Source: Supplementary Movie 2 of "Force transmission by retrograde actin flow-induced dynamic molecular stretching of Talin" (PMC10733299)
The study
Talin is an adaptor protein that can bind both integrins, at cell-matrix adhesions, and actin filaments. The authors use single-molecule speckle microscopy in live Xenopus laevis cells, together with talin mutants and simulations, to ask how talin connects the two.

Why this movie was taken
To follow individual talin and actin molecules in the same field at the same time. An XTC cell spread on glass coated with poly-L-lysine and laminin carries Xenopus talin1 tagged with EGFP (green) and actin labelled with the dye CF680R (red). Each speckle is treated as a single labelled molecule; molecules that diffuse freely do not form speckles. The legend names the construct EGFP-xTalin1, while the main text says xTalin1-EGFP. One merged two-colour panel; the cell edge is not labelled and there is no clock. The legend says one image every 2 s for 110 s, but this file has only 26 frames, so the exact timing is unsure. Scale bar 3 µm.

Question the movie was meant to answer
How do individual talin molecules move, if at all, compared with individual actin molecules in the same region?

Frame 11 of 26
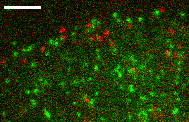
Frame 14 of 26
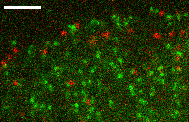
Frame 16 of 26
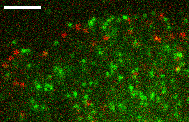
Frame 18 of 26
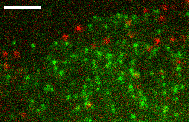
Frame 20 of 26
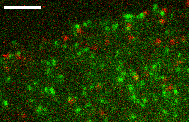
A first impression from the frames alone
A carried talin appears to stop while the actin beside it keeps flowing. Seen: from about frame 9-10 to frame 21 one talin speckle can be linked inward by about 0.5-0.7 µm, roughly 50-60 nm per interval, which is the local actin speed. From frame 21 to 25-26 it shifts by only about 0.1 µm or less, while the neighbouring actin speckle advances a further 0.3-0.4 µm. Inference: the notes treat anchored and carried talins as separate groups, but this looks like one molecule changing state. It may have been carried by actin and then caught by integrin, with the actin link slipping or the rod extending. Replacement of one molecule by another at the end of the path is the main alternative, and in frame 26 the spot merges into a streak.

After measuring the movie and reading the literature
A drifting talin slows, not clearly stopping
One talin spot that drifts inward at about two-thirds of the speed of nearby actin seems to slow over its last five frames, but a stop or capture is not shown, and the source paper already counts talins that switch from flowing to stationary.

Talin can be anchored at the substrate or carried inward by flowing actin. The first reader saw one talin that seemed to be carried and then caught. This is one track in one cell, and the tests that would show capture (an integrin or adhesion marker, a second tag, a binding mutant) cannot be run on this movie.

I tracked the talin, the actin beside it and a stationary talin nearby. The talin moves 522 nm in frames 10-21 and only 64 nm in frames 21-25, while the actin moves another 220 nm. The stationary talin does not shift, so the stage is not responsible.

Two parts of the finding fail. The talin was never at actin speed: 47±3 against 68±1 nm per frame, a ratio of 0.69. And a full stop is not shown. Ordinary change-point tests give p = 0.05 to 0.25, and in frame 26 the streak resolves into two spots, the lower slightly further inward. Frames 16-20 were nearly as slow, and the plateau begins just after a single 137-nm step.

Slowing is more credible than a stop. Against the actin's own displacement, with every split allowed, p = 0.04. Brightness-matched synthetic speckles in the real frames give so slow a late slope in 0.7% of steady tracks, though that window was chosen after the fact; the split-free stop score is matched in 4.7%, and the comparison with actin without frame 26 in 14%. The observed score fits partial slowing (median 1.46) better than a full stop (2.89), but a tenth of full stops score as low. I put slowing at about one in two, steady drift at one in three, and replacement at one in eight; brightness shows no step, but equal-brightness replacement is possible.

In Movie 1, six of 58 tracks were flagged run-to-stop and none of the six is a clean stop in its kymograph; a stop-to-run event is plain.

The kind of event is not new. The source paper reports flowing-to-stationary switching, with a rate in Figs 1h and 2g, 2.98% of 1140 speckles in its Supplementary Table 1, and an 'F to S' class for wild type and rod mutants in Fig. 3d. Fig. 1g also includes talin/actin ratios near 0.65. So anchored and carried talins are not treated there as fixed groups. What remains is one uncertain example beside a tracked actin, and I score it low.

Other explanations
1) Steady slow drift with localisation noise (about 35%). For: straight line nearly as good (p 0.05-0.25); residual scatter of 35 nm is ordinary for steady synthetic spots (median 39 nm); a 137-nm step or larger in 56% of them. Against: a check late slope and stop score.
2) Replacement or overlap of two talins (about 12%). For: crowded field (72 green detections per frame), brighter than most tracked talins (amplitude 165), a streak just above it in frames 21-26. Against: continuous path and no intensity dip or step at frames 20-22; fits that include the streak barely move the position in frames 21-24. An equal-brightness replacement cannot be excluded.
3) Stick-slip, slow-jump-slow at frames 16-20, 20-21, 21-25 (about 3%). The sampling is too coarse and the step is not unusual.
4) Stage drift or repeated frames: rejected.

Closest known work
PMC10733299 (source, opened) is nearest: flowing-to-stationary talin switching counted in 1140 speckles from 3 cells. Differs only in that no example of this direction is shown beside a simultaneously tracked actin. Left as new: nothing established; at most one uncertain example.
PMC10479399 (preprint, opened): same k2 and k4.
PMC3243729 (opened): single talins stretch and relax over 50-350 nm for 6-16 s, N-terminal EGFP at rest; a two-tag length measurement, not a carried talin that stops.
PMC8149821 (opened, keyword passages): about 40% of immobilised kindlin-2, similar for talin-1, move rearward above 2 nm/s against about 75% of actin; no switch followed.
PMC4686655 (opened, only reference-list passage returned): vinculin and talin engagement; background.

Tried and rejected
Stage drift (stationary talin). Repeated frames. Saturation and intensity step. Two- and three-spot fits against the streak. Automatic change-point scan: flagged the target at p = 0.017 with a fit ratio of only 1.06, but also 2 of 11 actin tracks, and 0 of 6 flagged Movie 1 run-to-stop tracks survived the kymograph check, so its p values are not trusted. Main-movie (142,98) and (151,73) were also flagged: the first is crowded by other spots, the second was inspected only as coordinates and dims and jitters. First simulation used a dimmer spot than the target and only full stops; rerun brightness-matched with partial slowing, which moved weight from steady drift to slowing. Not possible here: an integrin-binding mutant, an adhesion marker, raw two-tag data. Frame interval unresolved: at 2 s, actin here is 34 nm/s, near the paper's 24-33, but Movie 1 also has only 31 frames for a stated 120 s, so speeds are per frame.

